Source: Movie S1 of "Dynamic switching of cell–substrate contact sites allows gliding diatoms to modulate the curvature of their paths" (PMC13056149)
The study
The authors track single cells of Craspedostauros australis, a pennate diatom with a rigid silica wall that glides on surfaces using adhesive strands secreted through slits in the wall (raphes). They combine tracking with electron microscopy, interference reflection microscopy and a mathematical model to study what sets the shape of a cell's path.

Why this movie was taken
It is the basic population recording. Cells from a monoclonal culture, in artificial seawater medium, settled on a glass coverslip (hydrophobically coated in the main assay), under uniform light and without chemical gradients. Single panel, brightfield, 4× objective, about 80 cells in one field (about 3.2 mm wide in the paper's recordings). Images were inverted and made binary, so cells are bright on black. Coloured lines are tracks from TrackMate software; colours only tell tracks apart and report nothing biological. Acquired at 1 frame per second for one hour; the printed clock runs from 10 to 3583 s over 359 movie frames, so roughly 10 s per frame. Scale bar 250 µm.

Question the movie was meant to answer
How do individual cells move across a uniform surface over an hour, and how do their paths compare between cells and over time?

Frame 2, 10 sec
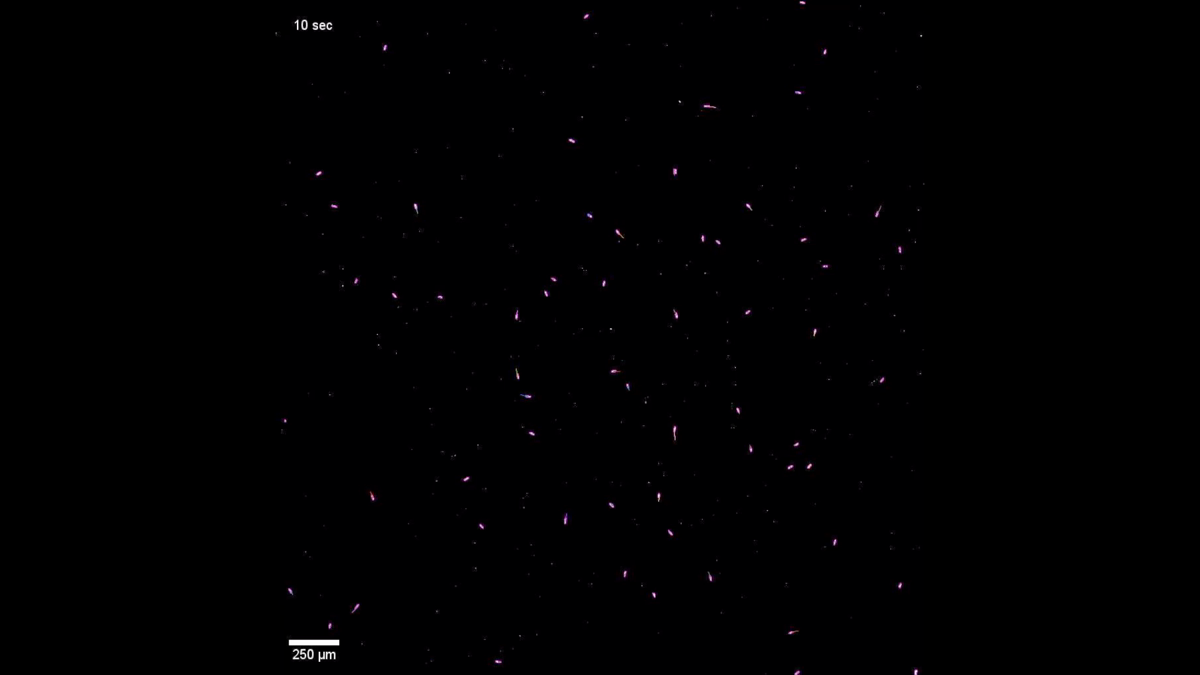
Each cell here is a Craspedostauros australis diatom, whose rigid silica wall stops it from crawling by changing shape. It glides instead on adhesive strands secreted through the raphes, the slits along its valves. From other work on diatoms, actin bundles lie beneath each raphe, and myosin motors probably pull the strands' membrane attachments along them, driving the cell the opposite way. The raphe therefore acts as a built-in rail, and its curvature, together with which part of it grips the glass, could set how the path bends. Reversing the drive sends a cell back without turning around.

The cells share one clonal origin and meet uniform light and no chemical gradient, so differences between paths should come mainly from each cell's raphe geometry, adhesion and motor activity, plus chance.

At 10 s the cells have already settled, sparsely enough that most are well clear of neighbours, and their long axes point in many directions with no obvious common alignment. Some are already gliding: short tracks extend from them, mostly along the cell's long axis, as raphe-driven motion predicts. The longest suggest a few micrometres per second. Others show little or no track, so they are slow, paused or not yet moving; path shape cannot be judged yet.

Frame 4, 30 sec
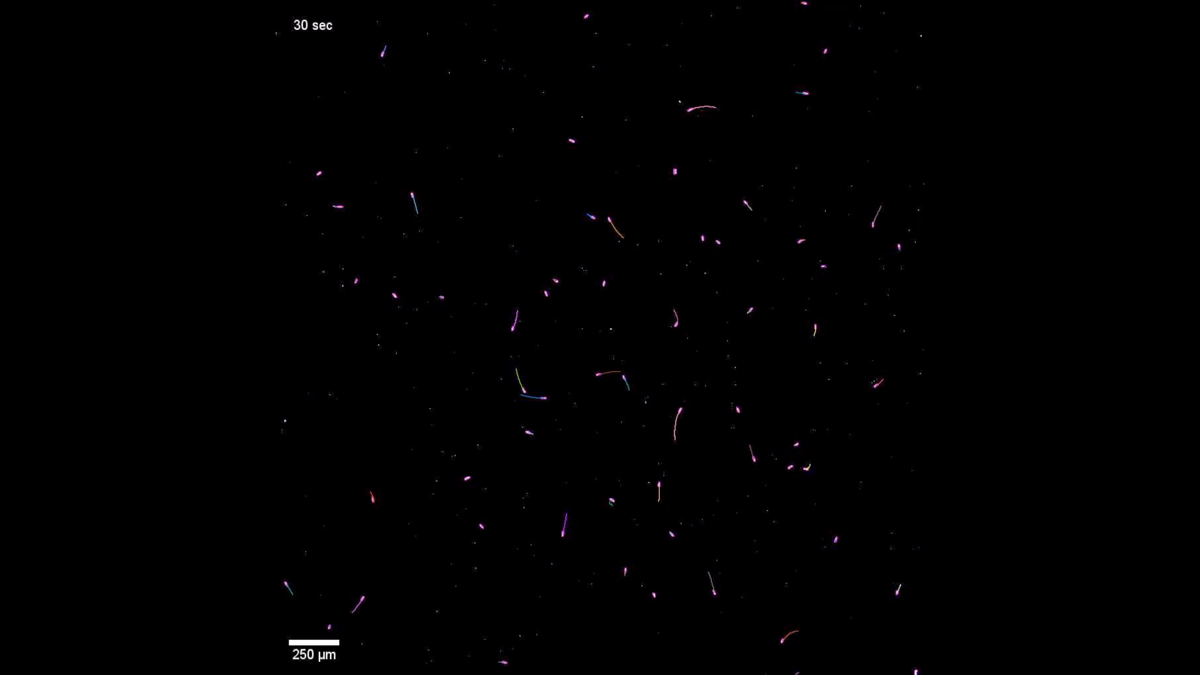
The gliding cells keep driving in one direction, and their paths now show shape. The fastest cover about 100 µm in 20 s, or roughly 5 µm/s, with steady progress and no clear reversal, so a cell's raphe motors probably keep pulling the same way for at least this long. Headings differ widely even between close neighbours, as expected without a chemical or light gradient.

Most longer paths bend smoothly, while others stay nearly straight. Bends occur to both left and right, and one cell below the field's centre makes a tight hook with little net travel. A curved raphe gripping along its length could give a gentle arc, and a small or off-centre contact could let a cell pivot, but 30 s of track cannot separate these.

About a third of the cells have hardly moved. Being clonal, they may differ in strand attachment or motor engagement rather than genotype; a temporary pause would look the same.

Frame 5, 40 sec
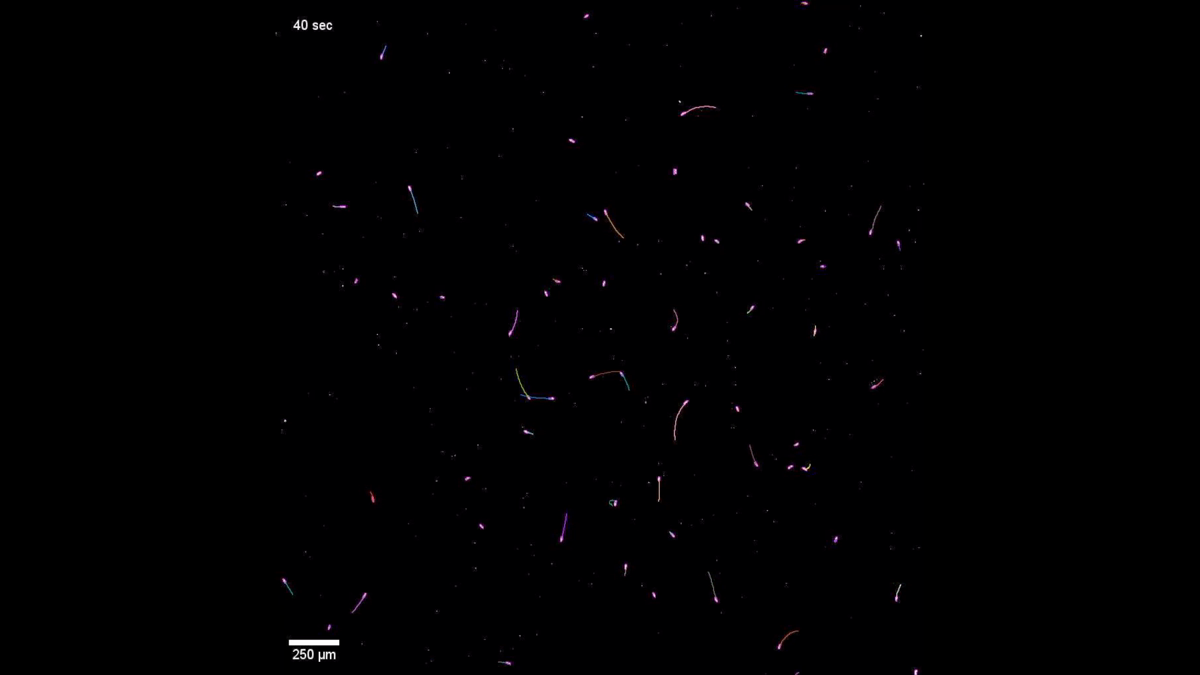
The gliding cells keep the same drive direction for another 10 s, and none in the close-up area clearly reverses. The fastest advance about 40–50 µm, still 4–5 µm/s, while others manage roughly 2–3 µm/s, so their net propulsion differs even within this clone.

Each moving cell tends to keep its own path shape. One arcing cell below the centre continues bending the same way, while a nearby cell stays almost straight. Such persistence favours a steady feature, such as raphe curvature or a stable contact region, over frequent random steering, though the record is short.

Below the centre, one cell has traced much of a loop only about a body length across, and its long axis has swung with the path. It is probably pivoting about a small or off-centre contact.

Two cells have just reached paths others took earlier. Diatoms can leave mucilage trails, but no deflection is visible yet.

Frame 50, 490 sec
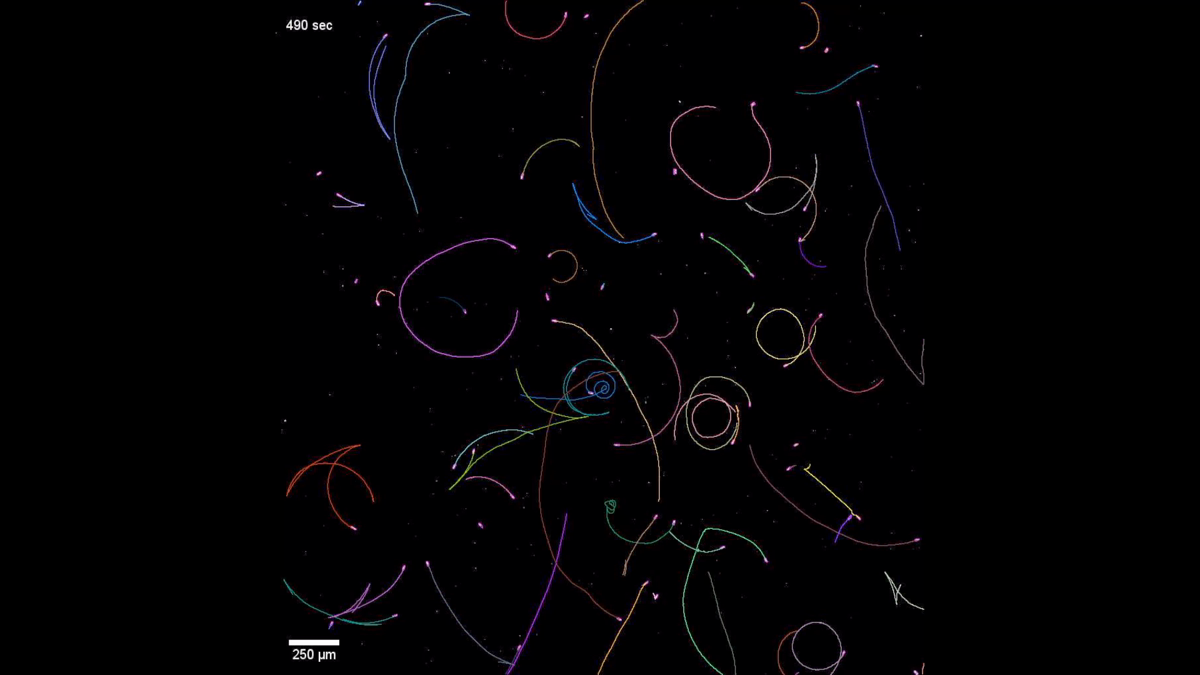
The cells now show several modes of gliding, and individual cells switch between them. Some hold a nearly constant turn: two right of centre close circles roughly 200 and 240 µm across, while others sweep much wider arcs. Sharp cusps mark reversals, where the raphe motors probably switch direction and the cell backs up without turning around. At the lower left, one cell reverses twice and changes radius each time, yet its arcs stay curved toward the same flank, so its rotation alternates between clockwise and counter-clockwise. A cell near the centre does the same while backing along almost the same arc. A bend fixed to the cell body, as raphe geometry would give, predicts this flip, while a changed grip could reset the radius. One cell just right of centre is an exception and bends toward its other flank after its cusp.

My earlier emphasis on a steady feature still needs qualifying: the tight looper escapes onto a wider arc, a near-straight glider enters a widening spiral, and a large-loop cell flips its bend without a cusp. Fixed raphe curvature alone cannot explain these switches; shifting adhesion could. Several idle cells started gliding, so they had been paused, but most of the idle group remain still.

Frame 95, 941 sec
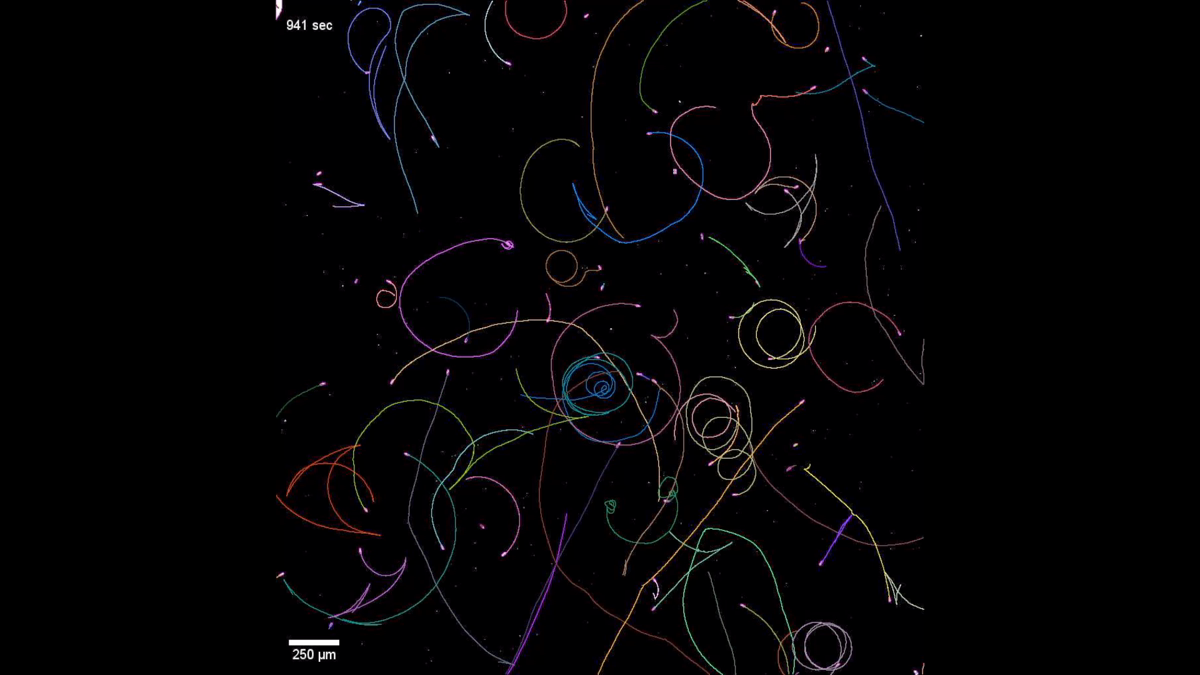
The cells keep a sense of turning much longer than they keep a turning radius. At the lower right, one repeats circles about 240 µm across that nearly overlap. Right of centre, one cell's loop grows from about 240 to 330 µm, while another's tightens from about 320 to 170 µm as its centre drifts. The central spiral keeps unwinding into a broad arc. Such gradual drift, without a change of turning side, could come from the gripping part of the raphe creeping along the valve, or from the cell slowly tilting.

Other cells switch abruptly. A wide-arc cell left of centre collapses into tight curls by 640 s and stays there, and the earlier tight looper, after escaping, starts small loops again. Tight looping is thus a state cells can enter, leave and re-enter, probably pivoting on a small contact.

One cell instead glides almost straight for over 1 mm, crossing older paths without obvious deflection, so any mucilage trails there do not steer it strongly. Reversals continue in others.

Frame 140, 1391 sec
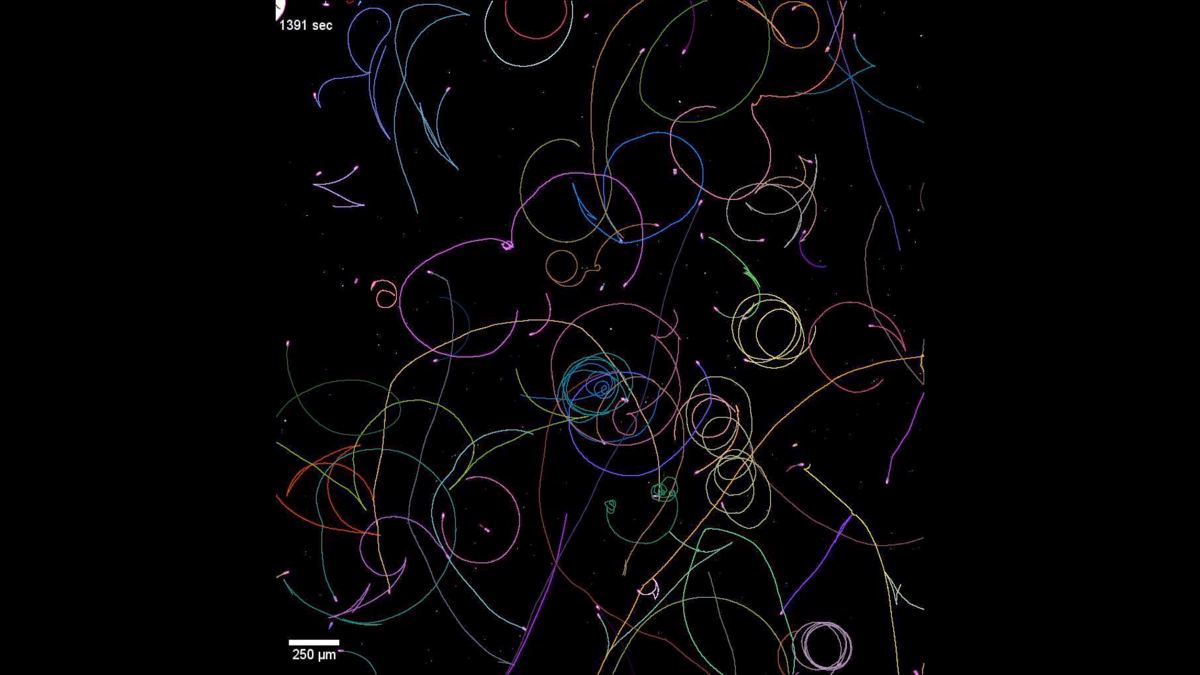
Tight curling now looks like a reversible interruption of a cell's usual path. The wide-arc cell left of centre, which I had said collapsed and stayed there, breaks out by about 1020 s and glides on an arc about 640 µm across, bending to the same side as its earlier arc of about 590 µm. A fixed feature such as raphe curvature may set that preferred turn, while a temporary small contact imposes the pivot. Another cell pauses just above centre, then arcs away after 1091 s.

Radius change is also reversible: right of centre, the drifting cell whose loops had narrowed to about 170 µm widens them to about 315 µm, apparently still turning the same way. That argues against a one-way slide of the contact.

Other cells hold their mode. The lower-right circler keeps nearly overlapping laps, and a near-straight glider covers about 1.2 mm through the crowded centre without obvious deflection. Reversals at the upper left still make cusps.

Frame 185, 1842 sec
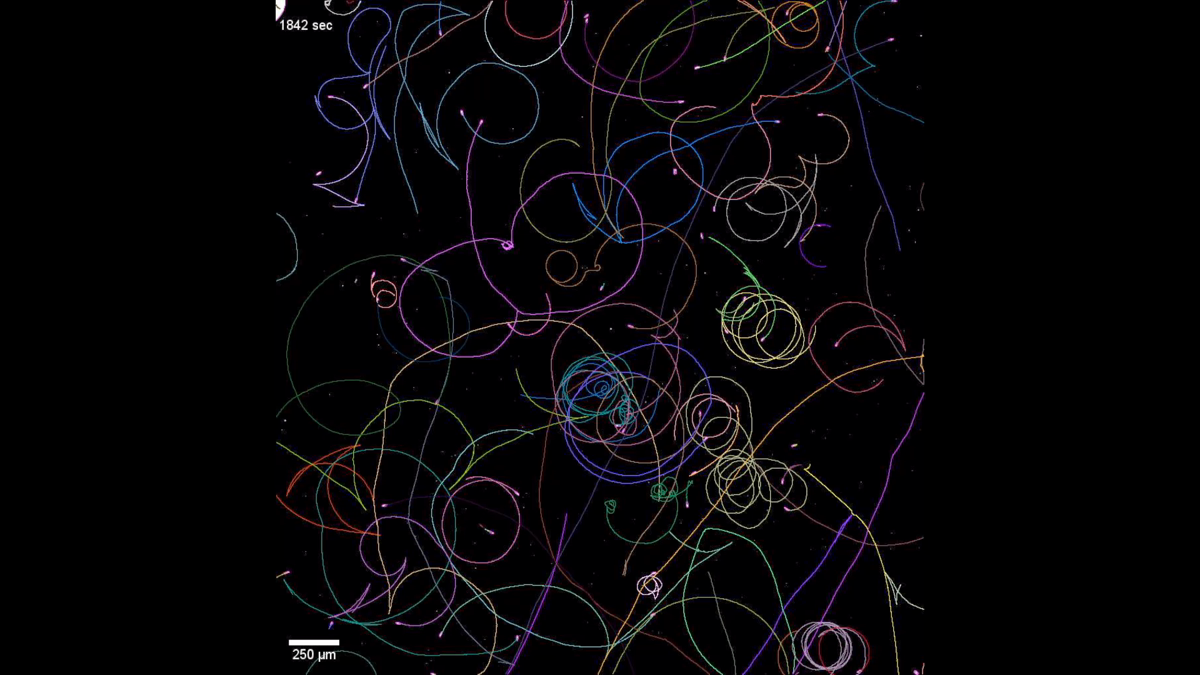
Cells keep exchanging modes, and reversing turns out to be as temporary as curling. Two cells that had been making cusps, one at the upper left and one right of centre, now hold one drive direction long enough to circle, about 400 and 270 µm across. Their motors probably stopped switching while an off-axis grip kept turning them.

A central circler instead drops from loops about 320 µm wide into tight curls by 1541 s and is still curling at the end, probably on a smaller contact. The curling begins at about 1400 s just as it meets another cell, so the encounter may have shifted its grip, though a coincidence is possible. The long-term tight looper leaves on only a short, jagged path. For that cell curling has been the dominant state, so my "interruption" view does not fit every cell.

Preferred turns still persist: the wide-arc cell left of centre keeps bending to the same side, and a central cell nearly retraces a lap about 700 µm across at roughly 4 µm/s. Near-straight gliders again cross old paths without clear deflection, so following of mucilage trails remains unsupported.

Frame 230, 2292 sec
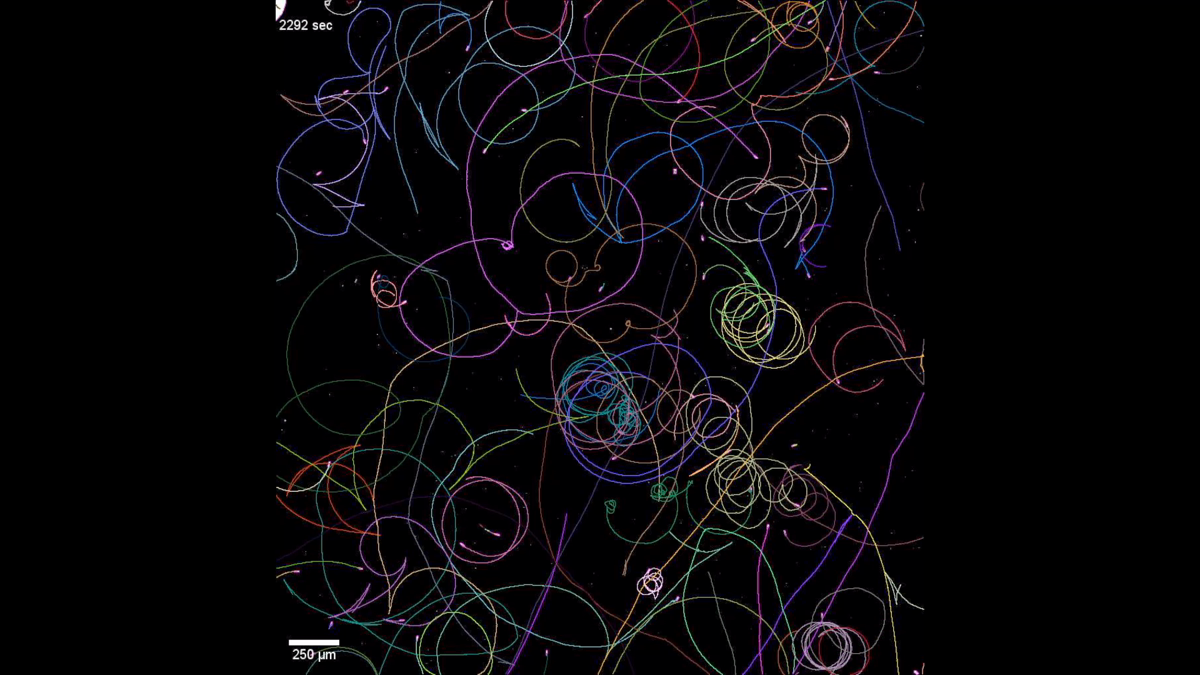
The cells hold a turning side through interruptions, yet that side is not fixed for good. A central cell stops in a tiny curl between about 1920 and 1990 s, leaves by 2062 s and bends to the same side as before, so probably a brief small contact was overlaid on an unchanged preferred turn. The wide-arc cell left of centre still bends its usual way, but its arc opens and its last 400 µm are nearly straight. The long-term tight looper sweeps most of a half circle about 320 µm wide before slowing again.

The central cell that nearly retraced its 700 µm lap qualifies my "preferred turn" reading: it leaves the circle, straightens, then curves to the opposite side with no cusp. Without a drive reversal, a shift in the gripping raphe segment or a change of cell tilt is more likely.

Drive switching also starts late in a persistent glider: an upper-right cell follows a broad arc, then reverses at about 2180 s and again at about 2240 s. The first reversal comes roughly 120 µm past a neighbour, so it needs no contact. The second comes when the cell has backed up to within about a body length of that neighbour, so contact may have triggered that one.

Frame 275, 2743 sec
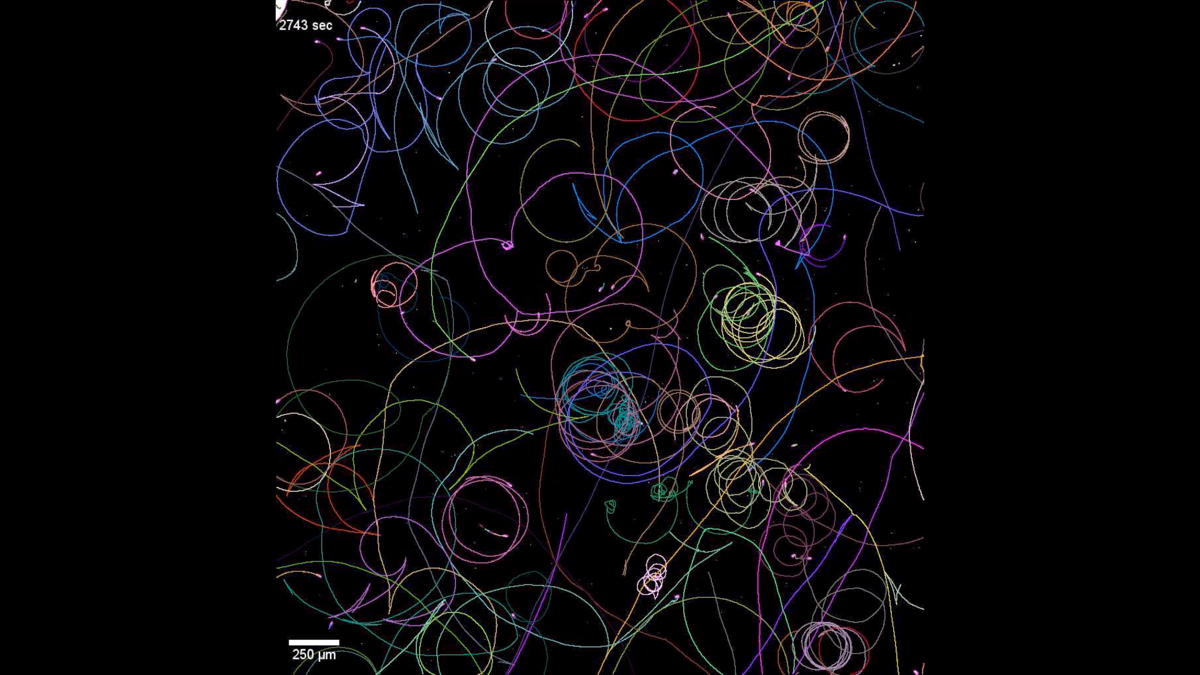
The cells again show that a bout of drive switching need not erase their habitual turn. The upper-right cell that reversed twice now glides away steadily for roughly 1 mm on a wide arc, bending to the same side as before its cusps, though more gently. One reversal swaps the sense of rotation and a second swaps it back, probably because the original end is in the lead again. It escapes by itself, so neighbour contact, if it mattered, had only a temporary effect.

Several circlers hold their mode: one at the upper right overlays most of a lap about 250 µm across, and one right of centre loops at about 250 µm while its centre drifts onto ground already looped over by a neighbour. The small looper below the centre keeps its tight turns but shifts its centre, so a tight grip does not anchor a cell to one spot.

A near-straight glider at the lower right swings into a broad arc without a cusp and leaves the field, again suggesting a shift in contact or tilt rather than a motor reversal.

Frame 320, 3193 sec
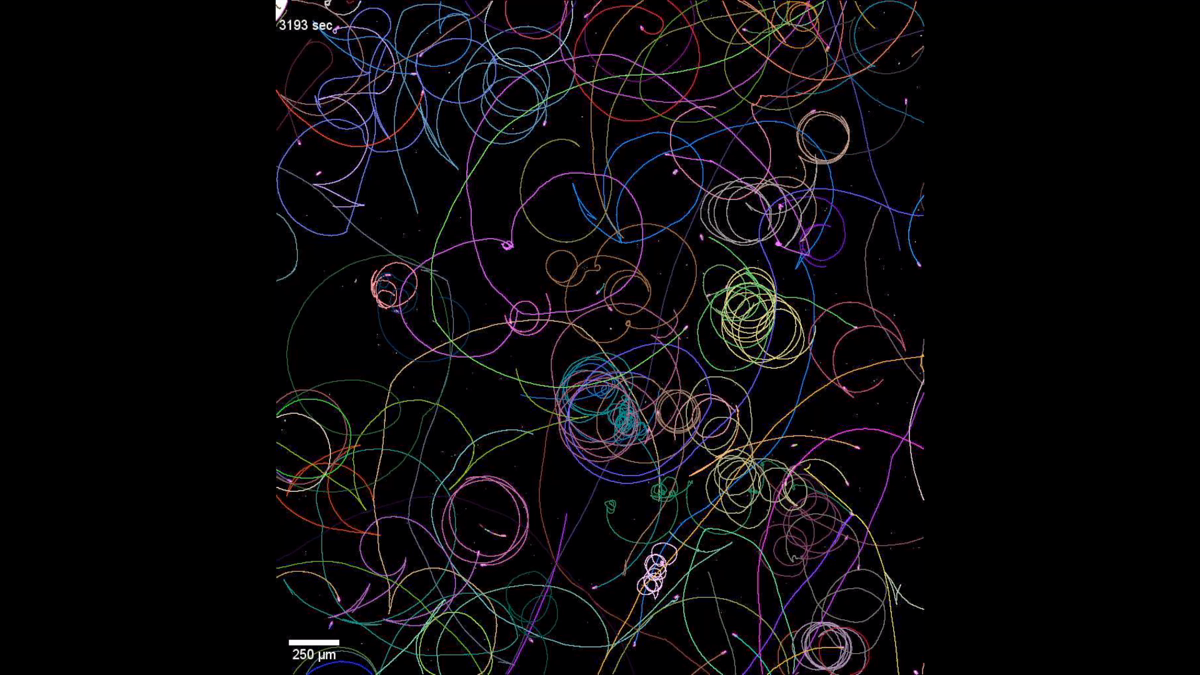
The cells keep leaving one gliding mode for another, while circlers persist beside them. Right of centre, a long-term looper exits its cluster after about 2900 s and covers more than 400 µm on a much straighter path, probably after its off-centre grip shifted. At the top, a cell that drew a circle about 600 µm across spirals inward to a curl near 115 µm without a cusp, as a shrinking or displaced contact could produce.

Drive switching also stops: a cell below and right of centre, which had shuttled along nearly one line, now holds one direction for about 500 µm. It passes within about 50 µm of a still neighbour near 2940 s without reversing, so a close pass is not enough to trigger a reversal.

The upper-right and lower-left circlers stay on almost the same circles, about 250 and 400 µm across, but slowly: neither completes a lap in these 450 s, and the lower-left one covers little more than a third. Turning radius can therefore hold while drive weakens. With surroundings unchanged, this coexistence again favours each cell's own motor and adhesion state.

